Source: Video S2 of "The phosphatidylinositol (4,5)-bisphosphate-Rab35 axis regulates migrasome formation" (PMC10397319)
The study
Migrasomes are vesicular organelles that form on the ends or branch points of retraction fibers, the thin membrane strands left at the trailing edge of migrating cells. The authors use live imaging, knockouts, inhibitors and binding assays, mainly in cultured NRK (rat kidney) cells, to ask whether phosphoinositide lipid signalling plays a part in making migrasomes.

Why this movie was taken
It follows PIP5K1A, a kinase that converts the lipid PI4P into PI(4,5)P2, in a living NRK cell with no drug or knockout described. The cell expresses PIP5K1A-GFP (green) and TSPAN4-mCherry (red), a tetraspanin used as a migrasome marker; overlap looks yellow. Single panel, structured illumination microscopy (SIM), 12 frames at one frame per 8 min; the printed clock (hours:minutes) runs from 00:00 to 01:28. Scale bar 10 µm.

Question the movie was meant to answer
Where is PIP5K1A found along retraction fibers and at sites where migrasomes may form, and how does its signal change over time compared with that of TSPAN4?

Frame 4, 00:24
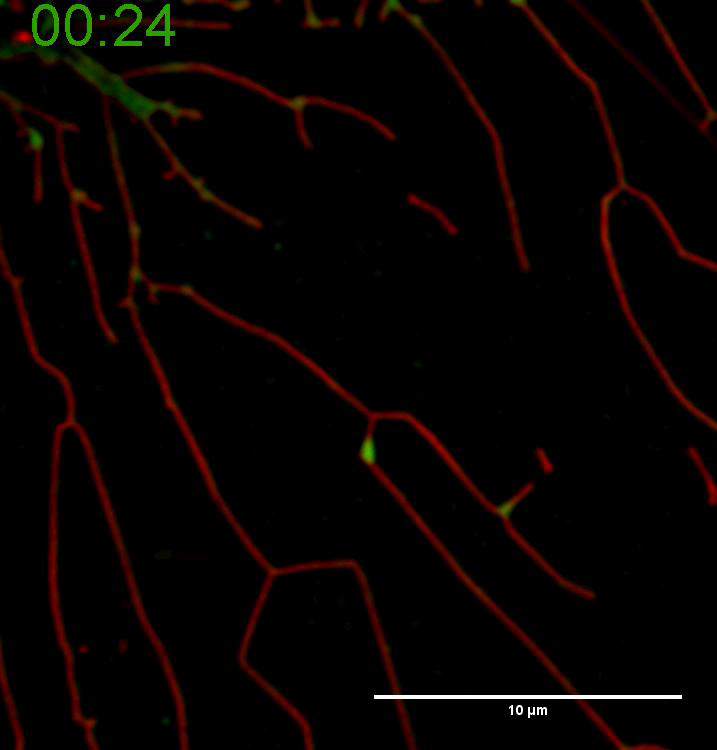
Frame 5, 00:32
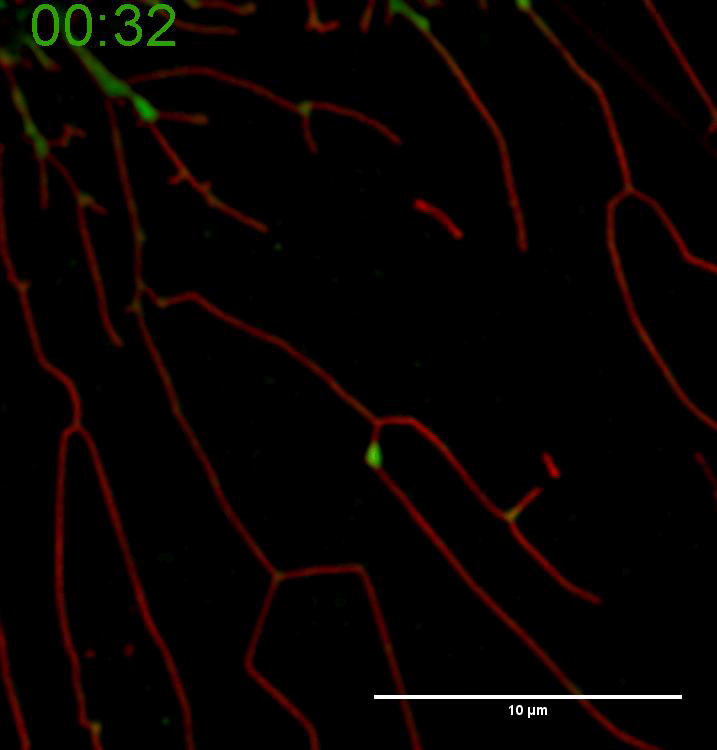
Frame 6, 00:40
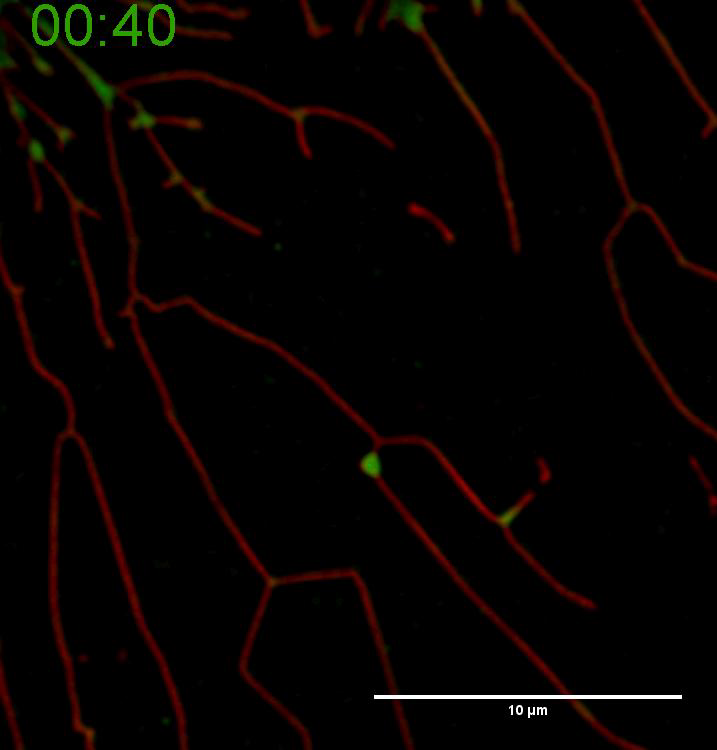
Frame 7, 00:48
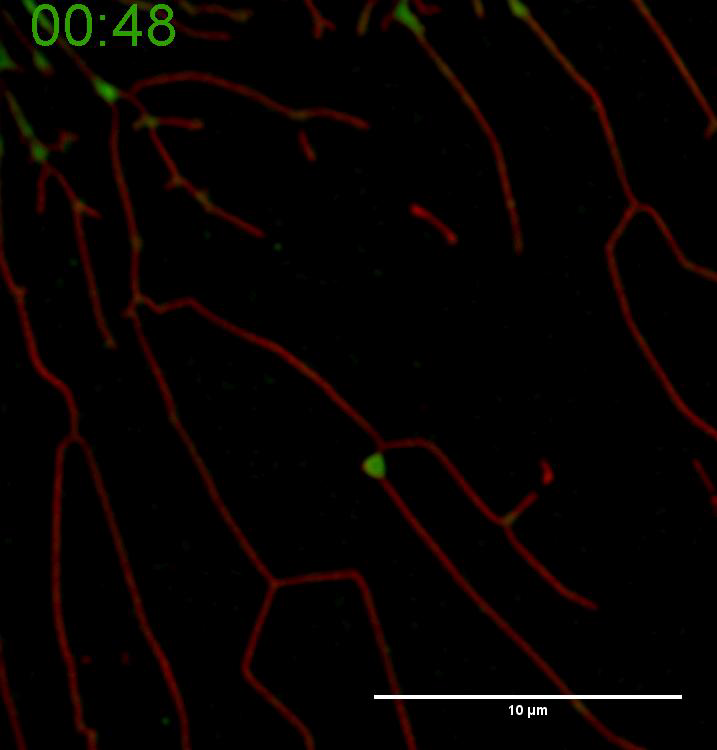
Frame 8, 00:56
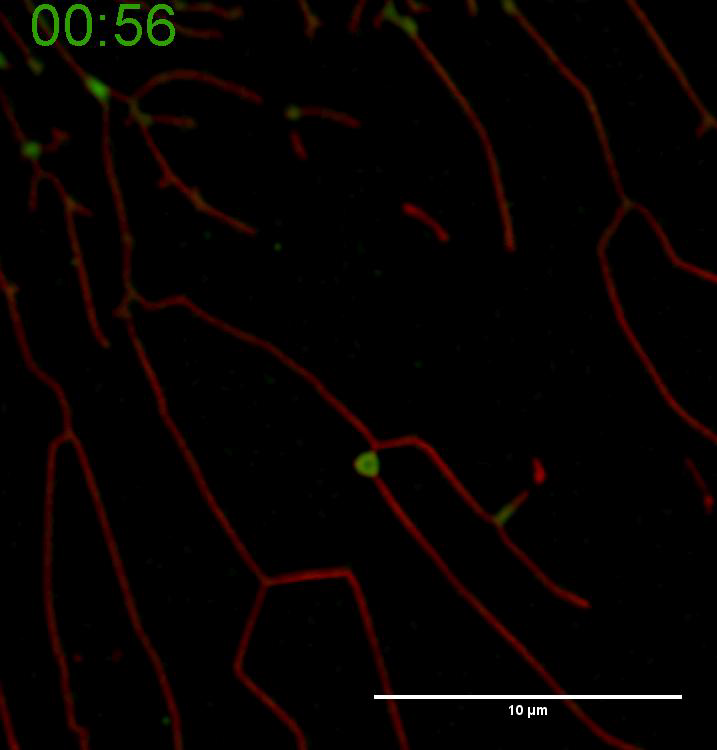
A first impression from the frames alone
The branch point moves to the kinase focus, so a migrasome that looks fork-born may have started beside the fork. Seen in frames: the focus begins as an elongated swelling separated from the fork by a short strand. That strand shortens, most clearly around 00:40, until the vesicle sits at the junction. Inference: zippering or tension moves the fork until it meets the kinase-rich swelling, which may then pin it. Migrasomes seen at branch points in still images could therefore include sites specified on the shaft. Alternatively, swelling simply consumes the linking strand.

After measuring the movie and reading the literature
A fork slides to a nearby budding vesicle
In one retraction fiber, a kinase-rich swelling first seen about 1.2 µm from a fork ended up touching that fork, mainly because the fork slid toward it, so a late still image would suggest a birthplace at the branch point that the early frames do not show.

The mechanism could not be tested: it would need an adhesion marker, faster imaging and many fibers. What follows is one event, 1 of 7 vesicles examined across three SIM movies.

Migrasomes are usually said to form at the tips or branch points of retraction fibers. Here one ends at a branch point but is already present beside it when filming starts. At 00:00 the PIP5K1A-GFP swelling sits on the lower arm of a fork, at an elbow, with 1.2 µm of fiber between it and the junction. By 01:20 the grown vesicle touches the junction.

What moved? Drift was corrected with detached TSPAN4 fragments; the fixed green specks could not be used. The fork travelled 0.89 µm along the link, about half in one step between 00:32 and 00:40. The focus ended 0.02 µm from its start on that axis, after shifting up to 0.22 µm toward the fork. It was not fixed: it drifted 0.41 µm sideways, and in the first five frames it closed slightly more of the gap than the fork did. Through frame 7 the separation fell by 0.79 µm while the radius rose by 0.10 µm; after that, growth did most of the closing. Fork movement dominates overall, but all three contribute.

The idea that the focus pins the fork is not supported. A left fork with no focus slid 1.65 µm and also stopped, and an upper-right fork jumped in the same 8-min interval as the central one. Against a network-wide cause, the left fork moved earlier, and two other forks moved only 0.26 and 0.03 µm. Anchor release with relaxation is an inference, helped by a report that migrasomes are largely stationary and tether swaying fibers. Attraction between swelling and junction cannot be excluded.

No repeat was seen: by eye, 0 of 4 vesicles in S1 and 0 of 2 in S5 show a fork travelling to an existing focus; several begin at forks or from cell-edge remnants. The swelling's birthplace is unseen, and it may itself have begun at an earlier fork.

Fig. 1g appears to show this focus, but its crop excludes the fork until 48 min, and the text uses it for recruitment order. The nearest paper, PMC11900186, reports the reverse: bulges on tubes move into the junction, and it predicts that foci on tubes must do so. What is left as new is that reversal, once. It is a modest caution about reading birthplace from still images, not evidence that such images mislead often.

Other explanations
1. Swelling consumes the linking strand (15% as main cause). Against: through frame 7, separation falls 0.79 µm while radius rises 0.10 µm. For: it accounts for most of the final closing, frames 7-12.
2. Focus moves into a stationary fork (5% as main cause). Against: fork +0.89 µm, focus -0.02 µm net on this axis. For: the focus supplies 0.22 of about 0.40 µm of closing in frames 1-5.
3. Bulge-junction attraction pulls the fork in (about 20%, as a contribution; not exclusive). For: bulges and junctions merge in the biomimetic system. Against: two forks make comparable moves without a focus. One event cannot exclude it.
4. Drift or projection artefact (under 3%). Relative separation is immune to translation.
5. The focus began at an earlier fork or a lost side branch that left the elbow. Untestable: filming starts too late. If true, the swelling was fork-born after all.

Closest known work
PMC11900186 (opened), nearest: bulges form preferentially at three-way junctions; bulges on tubes move toward and merge with the junctional bulge; a nucleation site within a tube is predicted to have to move into the nearest junction or mature less often. Same: a swelling on a tube ends at a junction. Different: here the junction does most of the moving, in a living cell, with no junctional bulge seen. That reversal, in one event, is all that is left as new.
PMC5674152 (opened): migrasomes largely stationary while fibers sway; they tether fibers to matrix. Different: no fork arriving at a focus in the passages read.
PMC9950420 (opened): swelling, then TSPAN4 stabilisation; no fork motion in the passage returned.
PMC7617726 (opened): review of junction preference; no fork motion in passages read.
PMC5478281 (not opened, search result only): tension-controlled axon zippering, a physical analogue.
PMC10397319 (opened): source paper.

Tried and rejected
Fixed green specks as substrate landmarks: rejected, they do not follow the drift. First measurement script failed on import; replaced by later scripts. Pinning by the focus: not supported, a focus-free fork also stops. Pure growth and pure focus movement: rejected as main causes, but both contribute. Network-wide fork motion: rejected, one fork moved 0.03 µm and one 0.26 µm. Repeat in S1 and S5: none seen, by eye only. Nanotube-junction and tunnelling-nanotube searches returned nothing relevant.

